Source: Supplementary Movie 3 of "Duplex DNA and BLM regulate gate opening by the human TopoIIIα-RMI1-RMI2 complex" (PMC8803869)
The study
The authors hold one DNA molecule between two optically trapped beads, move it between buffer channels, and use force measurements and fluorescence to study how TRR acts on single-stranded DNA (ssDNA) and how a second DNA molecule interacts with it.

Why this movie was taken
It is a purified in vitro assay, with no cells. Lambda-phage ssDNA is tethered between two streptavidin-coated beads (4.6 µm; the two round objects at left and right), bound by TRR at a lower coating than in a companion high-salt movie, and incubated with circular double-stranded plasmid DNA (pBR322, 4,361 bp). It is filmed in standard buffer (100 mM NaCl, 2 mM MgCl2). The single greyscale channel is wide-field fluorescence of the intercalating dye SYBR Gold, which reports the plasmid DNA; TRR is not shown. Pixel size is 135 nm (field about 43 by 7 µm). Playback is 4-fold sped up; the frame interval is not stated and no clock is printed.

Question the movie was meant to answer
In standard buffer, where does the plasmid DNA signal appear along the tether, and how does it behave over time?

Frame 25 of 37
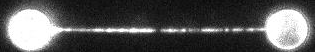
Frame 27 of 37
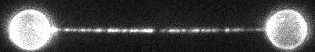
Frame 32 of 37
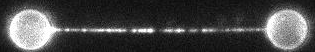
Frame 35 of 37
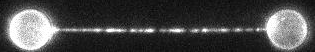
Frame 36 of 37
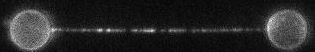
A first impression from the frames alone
A dark boundary at mid-tether persists while DNA on both sides rearranges. Seen: a narrow dark break stays near fractional position 0.5 in every lit frame after the blackout, and I saw no bright patch cross it. A shallower dip lies at nearly the same fraction in frames 14-16, just right of the formerly brightest spot, so the boundary may predate the blackout. Inference: plasmid that moves along the ssDNA is stopped here by a TRR complex or cluster, a folded ssDNA structure, or a stretch that neither holds plasmid nor stains. A stable roadblock on a tether with low TRR coating would mean bound TRR can both load a second DNA and limit where it travels. The break also suggests that dye on bare ssDNA adds little signal there.

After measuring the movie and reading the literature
A fixed dark gap midway along a tether
On the one tether filmed, a spot near the middle stays poor in stained plasmid DNA in all 11 fully lit frames after the dark interval while the pattern on both sides partly changes, but the movie cannot show that plasmids are blocked there.

The tests the roadblock idea needs came out unavailable or against it. TRR and plasmid were not filmed together, there is one tether, and individual plasmids cannot be followed. The one test possible, exchange of signal across the break, shows nothing unusual there: the share left of it moves by up to 4.4 points in one step, typical of other positions, and a correlation that first looked suggestive vanished when run everywhere.

What is real is the break. On this tether, a single strand of lambda DNA partly coated with TRR and carrying stained plasmid rings, a dark site sits at half the bead distance. Its minimum stays within one pixel in 11 of 11 full-exposure frames (25-35), deeper and steadier than random shifts of the profiles give. It is about 0.8 µm wide at 0.6 of median brightness and partly filled in some frames.

The DNA on both sides changes less than the first reader thought. With the break removed, frames still correlate at 0.47, and minima persist at x = 127, 187 and 245. The break is the strongest member of a fixed pattern. Whether it predates the dark interval is unclear: the dip in frames 14-16 is matched by a fifth of windows elsewhere.

The other movies help partly. Movie 1, where dsDNA is exchanged with solution in seconds, also has a persistent pattern with a strong minimum, though beside a bright spot that exaggerates it. So fixed dark sites need no blocked sliding. Movie 2, high salt with flow, has no break of this depth, but weak minima near one bead pass the nominal test in 2 of 3 windows, so it is not a clean negative.

Supplementary Fig. 5b prints three frames of this movie, mirrored, with the gap visible, above the TRR image of the same tether. By eye there is no TRR cluster at mid-tether; a narrow, shallow dip lies almost at the gap. Such dips are common there and the other plasmid minima were not matched to them, so this is a hint from one image. It speaks against a TRR-cluster roadblock. Another tether's kymograph also shows fixed dark lines.

My best guess, about 50%, is a TRR-poor and therefore plasmid-poor stretch; the cause is untested. The first reader listed a non-holding stretch among its options, but stopping of moving plasmid is not shown. The paper displays the gap without comment. Boundaries to sliding rings are known elsewhere, as for cohesin at CTCF.

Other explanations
1. Plasmids held on either side leave an interval empty by chance (about 20%). For: incomplete coverage; one plasmid covers about 450 nm (Supp. Note 5). Against: needs held plasmids at both edges although most are said to diffuse.
2. TRR-independent obstacle, folded ssDNA, or sequence-specific stretch (about 15%). For: not excluded. Against: folded ssDNA should take up intercalator; other tethers shown have no obvious gap at 0.5, by eye only.
3. TRR cluster as roadblock (about 10%). For: lasting break; the authors lowered TRR coating to allow diffusion. Against: no bright TRR spot there in Supp. Fig. 5b (one image); a point obstacle should not keep about 0.8 µm empty; no reduced exchange measured.
4. Camera, drift, repeated frames, display scaling (under 3%). Against: no two consecutive frames are the same; the gap is elsewhere or absent in the other movies; the published panels show it at the same tether fraction although they are mirrored.

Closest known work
Nearest: PMC8803869 (source, opened). Same: shows this gap in Supp. Fig. 5b, fixed dark lines in Supp. Fig. 4a, and says TRR coating limits plasmid diffusion. Left as new: only the measurement that the gap is fixed over 11 frames, and its apparent match to a TRR dip.
PMC5167347 (opened): cohesin rings diffuse on dsDNA, pass obstacles up to about 11 nm, fail at about 21 nm; CTCF is a boundary. Same idea; different ring and track, with labelled obstacles.
PMC4742970 (opened): Msh2-Msh6 blocked by, Msh2-Msh3 passing, roadblocks on dsDNA. Same kind; different molecules.
PMC6856136 (only the abstract read): RecA filaments on ssDNA prevent RecN sliding off. Same kind; different molecules.
PMC12849704 and PMC8191776 (keyword passages read): nothing found on plasmids stopped on ssDNA.

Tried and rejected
Exchange test: with wide compartments DNA seemed to swap across x = 127 and 187 (r = -0.73, -0.74) but not 157 (-0.23). Scanned at every position with three window widths, 157 is unremarkable (19th, 41st, 65th percentile). Came out against a barrier; dropped.
Free stretch-and-shift alignment of pre- and post-blackout patterns gave correlations of only 0.28-0.37, often at the search limit: unreliable.
Per-frame gap FWHM (8-16 px) used noisy flanking peaks; the mean profile was used instead.
Movie 2 as a clean negative: rejected, since weak minima pass the nominal test.

